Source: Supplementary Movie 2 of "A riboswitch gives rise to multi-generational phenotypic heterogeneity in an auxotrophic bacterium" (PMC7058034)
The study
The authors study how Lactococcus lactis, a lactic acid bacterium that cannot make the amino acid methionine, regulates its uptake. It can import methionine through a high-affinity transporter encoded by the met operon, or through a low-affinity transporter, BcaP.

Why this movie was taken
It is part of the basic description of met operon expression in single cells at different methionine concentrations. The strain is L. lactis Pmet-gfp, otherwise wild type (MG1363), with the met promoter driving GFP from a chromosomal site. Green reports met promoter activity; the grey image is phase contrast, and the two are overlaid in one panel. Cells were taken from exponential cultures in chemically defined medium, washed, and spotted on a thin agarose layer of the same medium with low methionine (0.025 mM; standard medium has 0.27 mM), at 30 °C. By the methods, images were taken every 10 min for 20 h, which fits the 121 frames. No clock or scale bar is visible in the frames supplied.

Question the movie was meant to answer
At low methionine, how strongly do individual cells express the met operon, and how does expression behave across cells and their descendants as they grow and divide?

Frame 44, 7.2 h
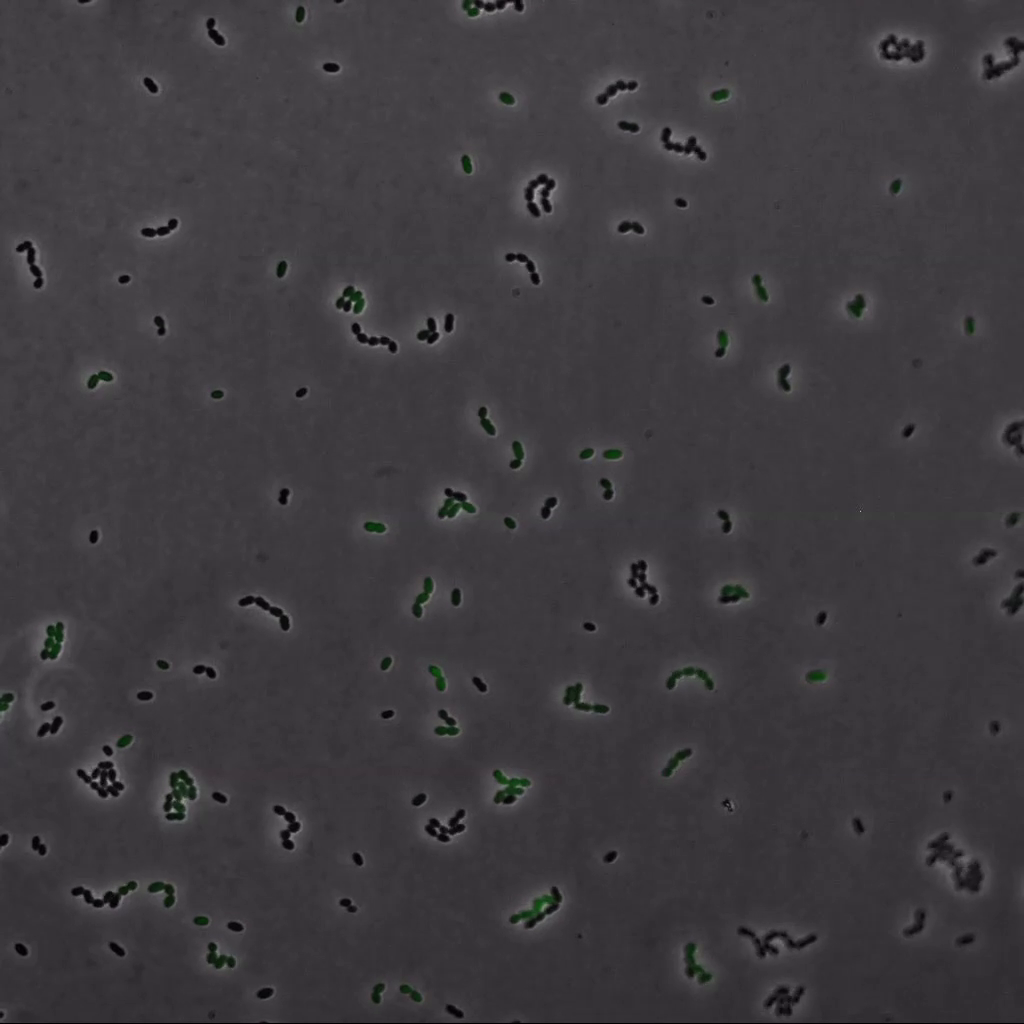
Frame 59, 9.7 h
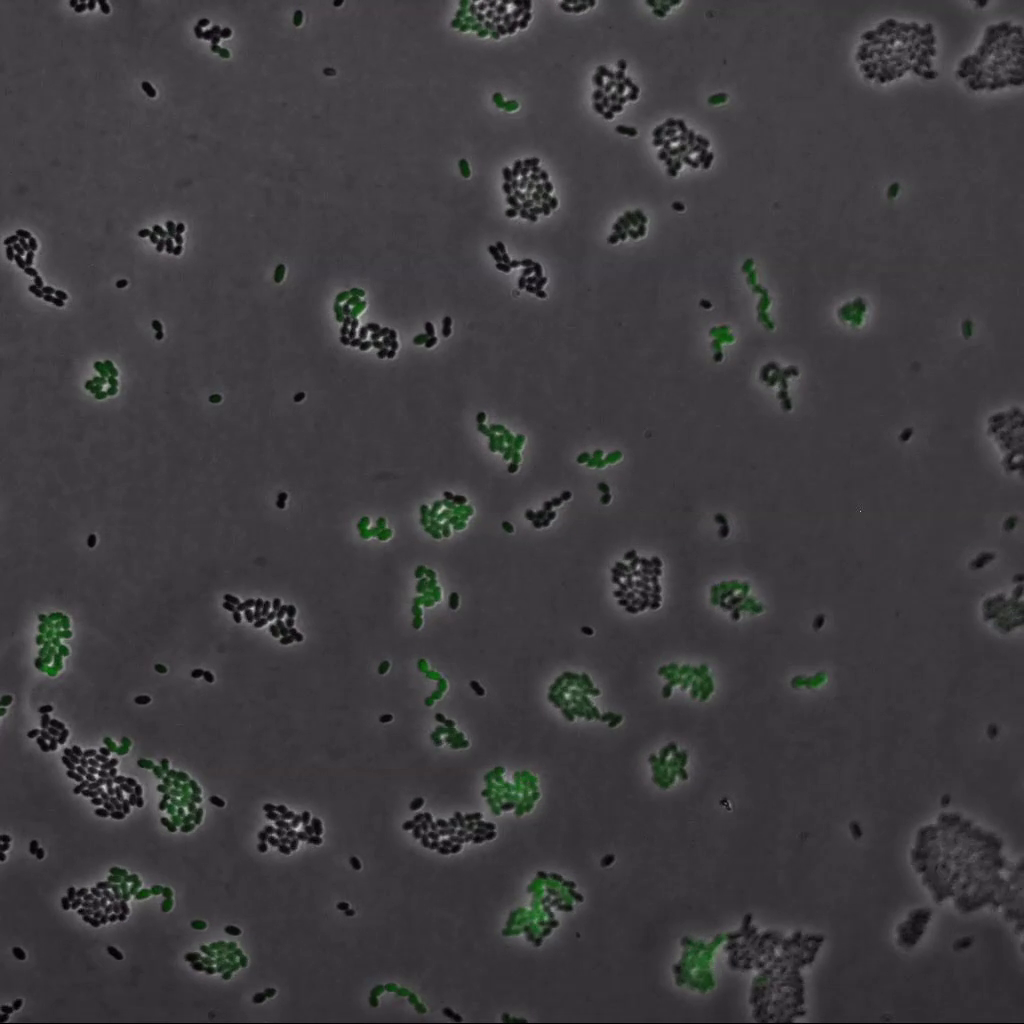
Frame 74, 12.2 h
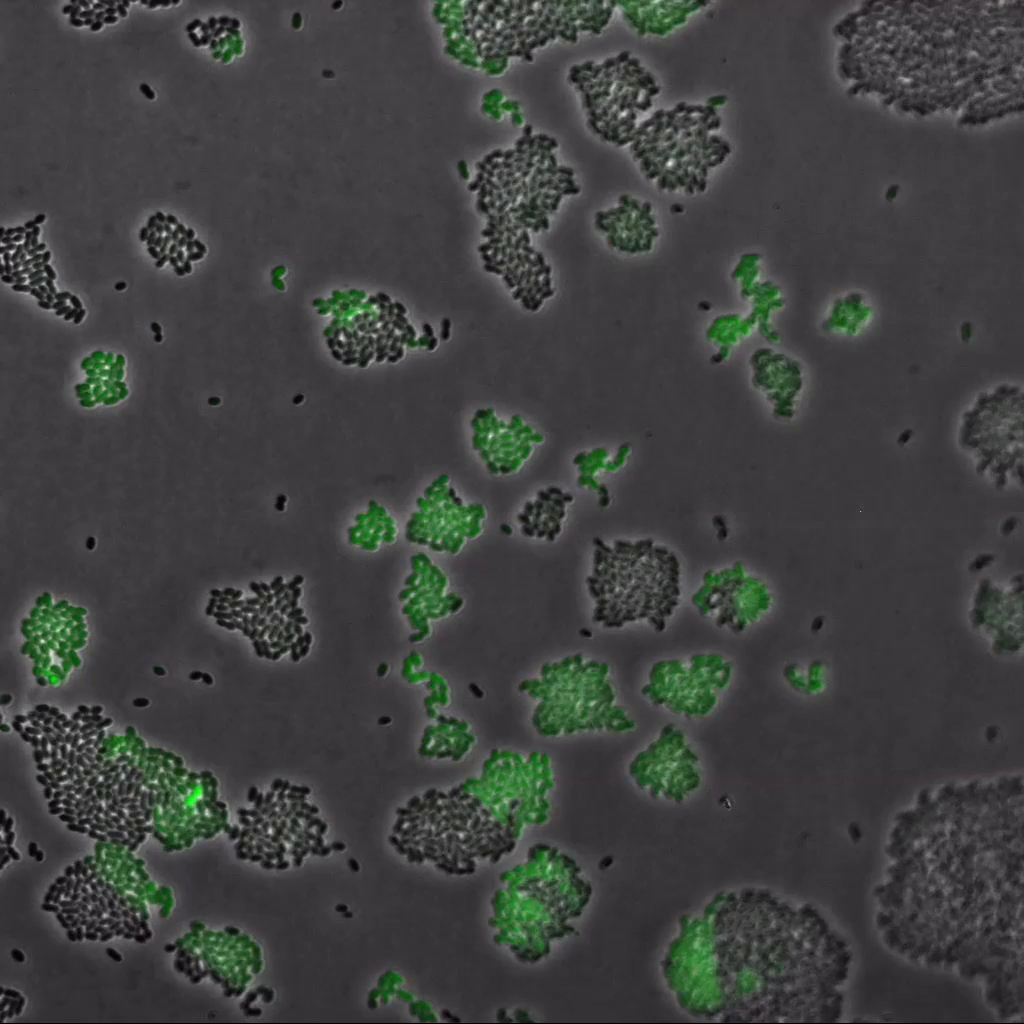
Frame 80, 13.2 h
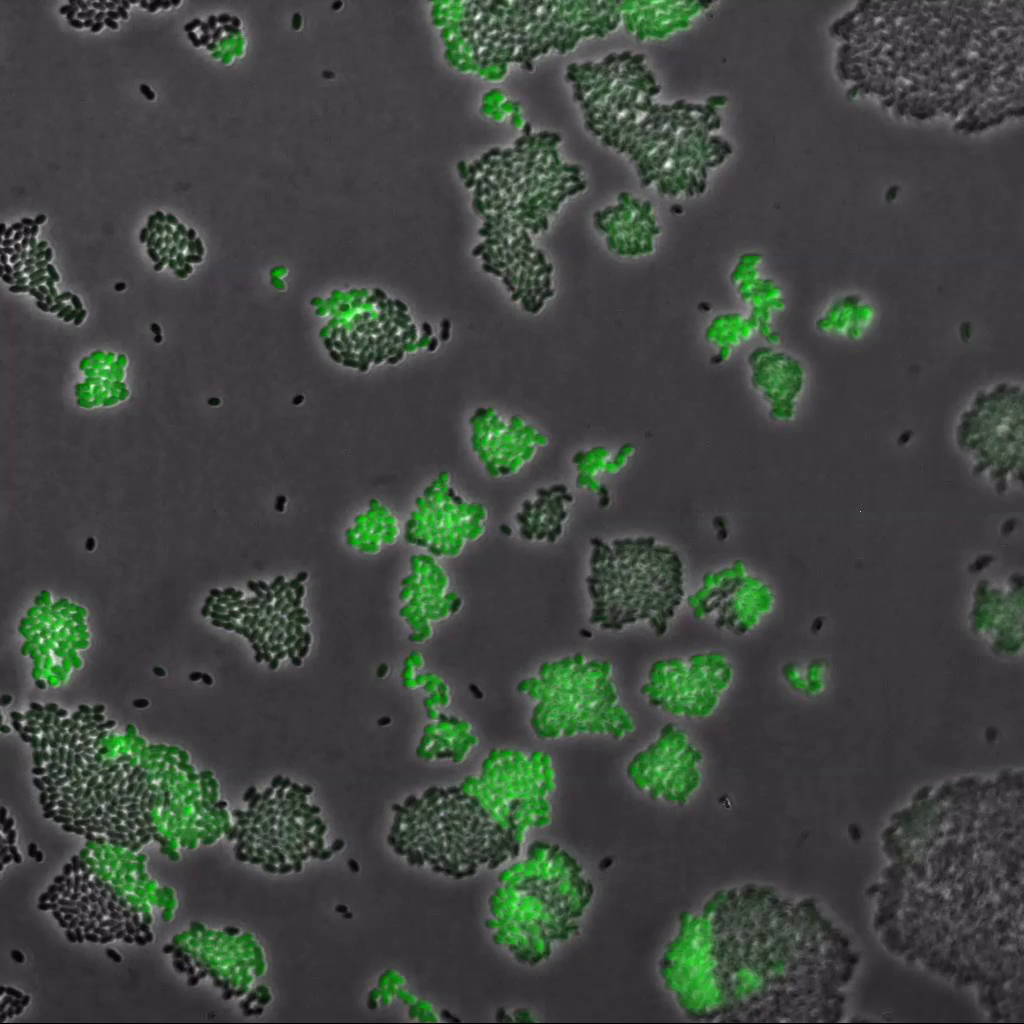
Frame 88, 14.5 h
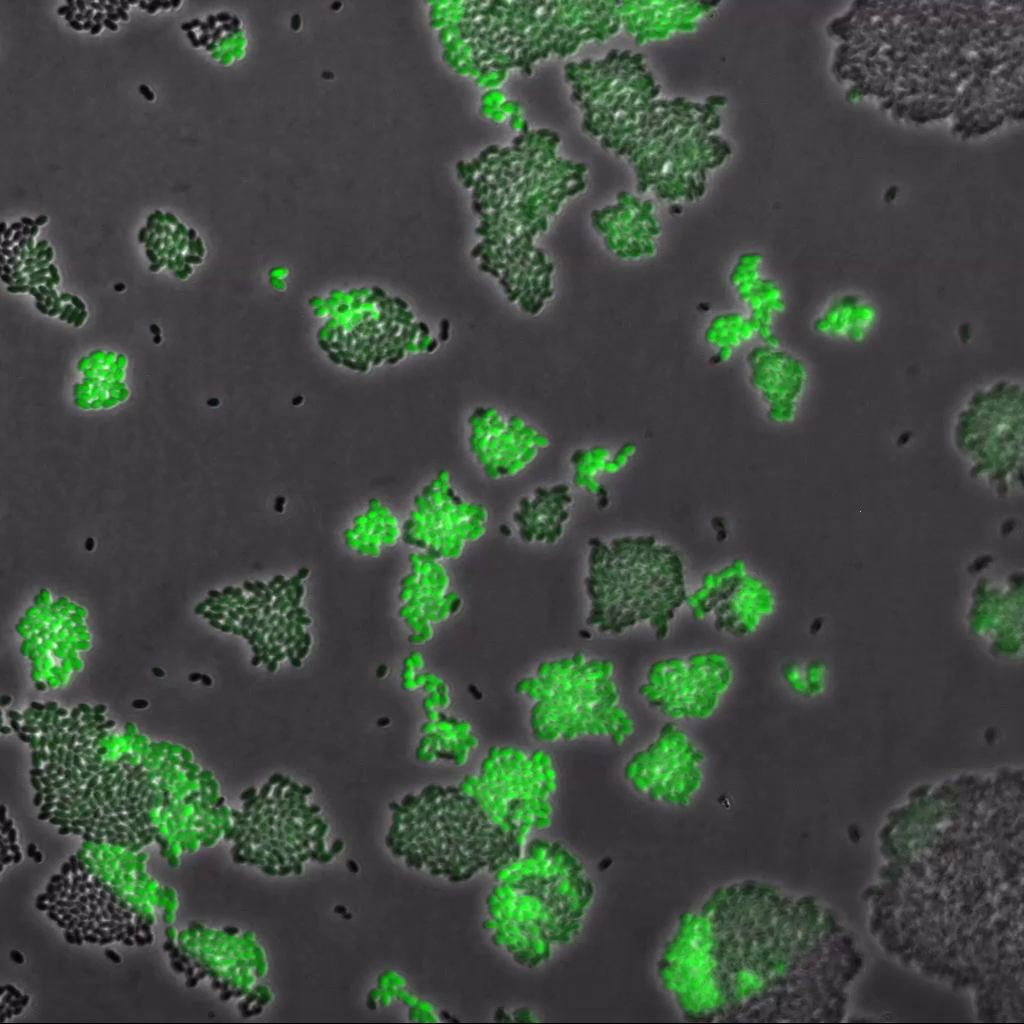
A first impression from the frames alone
Rare off-to-on switching during growth, with no obvious reverse switch. Seen: one end cell of a dark chain turns GFP-positive at about 8.2 h and founds a positive group while its chain stays dark; a second positive patch appears in a dark colony at about 9.5 h and enlarges. I saw no met-high sublineage fade to dark during growth. Inference: switching may be stochastic, rare and biased toward the on state at low methionine. Stable GFP hides recent on-to-off events, but several doublings should have revealed early ones.

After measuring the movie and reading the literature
Methionine-uptake gene switches on, and probably off
In one of 18 dark bacterial families followed in this film the methionine-uptake gene turned on in a few cells, as the authors already reported, and in one of 18 bright families a branch probably turned off, so the first reader's "no reverse switch" is probably wrong.

What could not be done comes first. There is no independent replicate: Supplementary Movie 4 is this same recording, identical in all 121 frames, and 0 of 3 other movies gave a clear switch. Full pedigrees, switching rates and a short-lived reporter were not available.

Lactococcus lactis at low methionine sits in one of two heritable states, with the uptake operon strongly or weakly expressed. I followed 36 growing clones, 18 bright and 18 dark.

The first reported switch is real. One dark cell grows into a short dark chain. Green is at background until frame 47, appears in the end cell by frames 48-50, about 8 h, and climbs while the chain median stays at background. About two hours later a cell of a neighbouring branch also lights up. This is 1 of 18 dark clones. The second patch, outside that census, grows from nothing after frame 58, but at the seam of two merging microcolonies where cells cannot be followed; I call it probable.

The claim of no reverse switch is probably wrong, on the strength of 1 of 18 bright clones. A single, isolated green cell is visible from frame 4 and becomes four green cells by frames 42-44. Two cells at the left end then fade, from 14 and 29 units to about 2 by frames 63-64, while the clone median stays above 20. Their descendants multiply as a dark fringe and stay near zero while the clone core reaches about 100. Three measurements limit this. The fade is 1.8 to 6 times stronger than dilution predicts; colour bleed reaches 29% of a neighbour's signal and inflates the start; and the left daughter was dimmer from the outset. A founder never fully committed is the main rival. I put on-to-off at 75%. Three other candidates for shut-off proved to be mixed founders or non-growing cells.

The inferred bias towards the high state is not supported: 1 of 18 against 1 of 18 settles nothing. Randomness and cause are untested; most colonies brighten after about 12 h, so falling methionine may contribute.

The paper reports the main point: switches in under 3% of colonies, plotted in Fig. 2g, and single-cell switches cited to Movie 4, described as GFP- to GFP+. Supplementary Fig. 4 pictures bright sectors and one dark wedge. Nearest opened paper outside it is PMC7909444, with on-to-off switching in Salmonella. What is left is one undescribed dark branch.

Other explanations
1. Hidden green founder or invasion. Event 1: about 2%, all ancestors visible and dark. Event 2: about 20%, seam not resolved.
2. Compression artefact: can shift onset by frames and bleeds up to 29% of a neighbour's signal; cannot make a signal that grows for 6 h; about 2% for event 1.
3. Falling methionine as trigger rather than chance: most colonies brighten gradually after about 12 h, later than the early onsets, and touching relatives stay dark. As a factor raising switching, about 35%, untested.
4. Dark branch: drifting dark cell about 2% (founder and four descendants isolated, frames 4-46); dead cells about 3% (they multiply); a dim founder never committed to ON, whose leftover or low-level GFP was unequally passed on, about 20% (left daughter dimmer, 9 versus 12.5 at frame 36; against: its line then rose to about 14). This dim start, and a fade faster than dilution, are the main evidence against my reading.
5. Mutation: not testable here; authors sequenced sectored colonies and found none.

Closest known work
PMC7058034 (source, opened): same recording and same rare off-to-on switching, plus colony sectors. Left as new: only a single-cell view of one on-to-off branch, and two onsets in one chain.
PMC7909444 (passages opened): Salmonella SPI-1 and flagellar genes, bistable; its abstract says regrowth of ON cells requires switching to OFF. Same kind of event, different genes, organism and growth cost.
PMC6677893 and PMC10359894 (search abstracts only): opvAB bistable switch; lineage memory of the mar operon.

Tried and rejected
Movie 4 as replicate: identical pixels. Green clones with dark cells checked as further off events and rejected: ring colony x545,y925 (dark and green founders together at frame 8); x732,y592 (dark and green founders together at frame 16); x597,y459 (two founders, the dimmer not visibly growing). x721,y342 shows one dark cell at its end at frame 66 and was not traced, so a further case is not excluded. x361,y340: merging of green and dark chains, later general greening. Lower-left mixed colony near x100,y890: green part present by frames 27-36. Movie 3 mixed colony: separate green clone. First tracking run lost merging colonies and its printout was cut off; replaced by the census in a check. No rates are given.

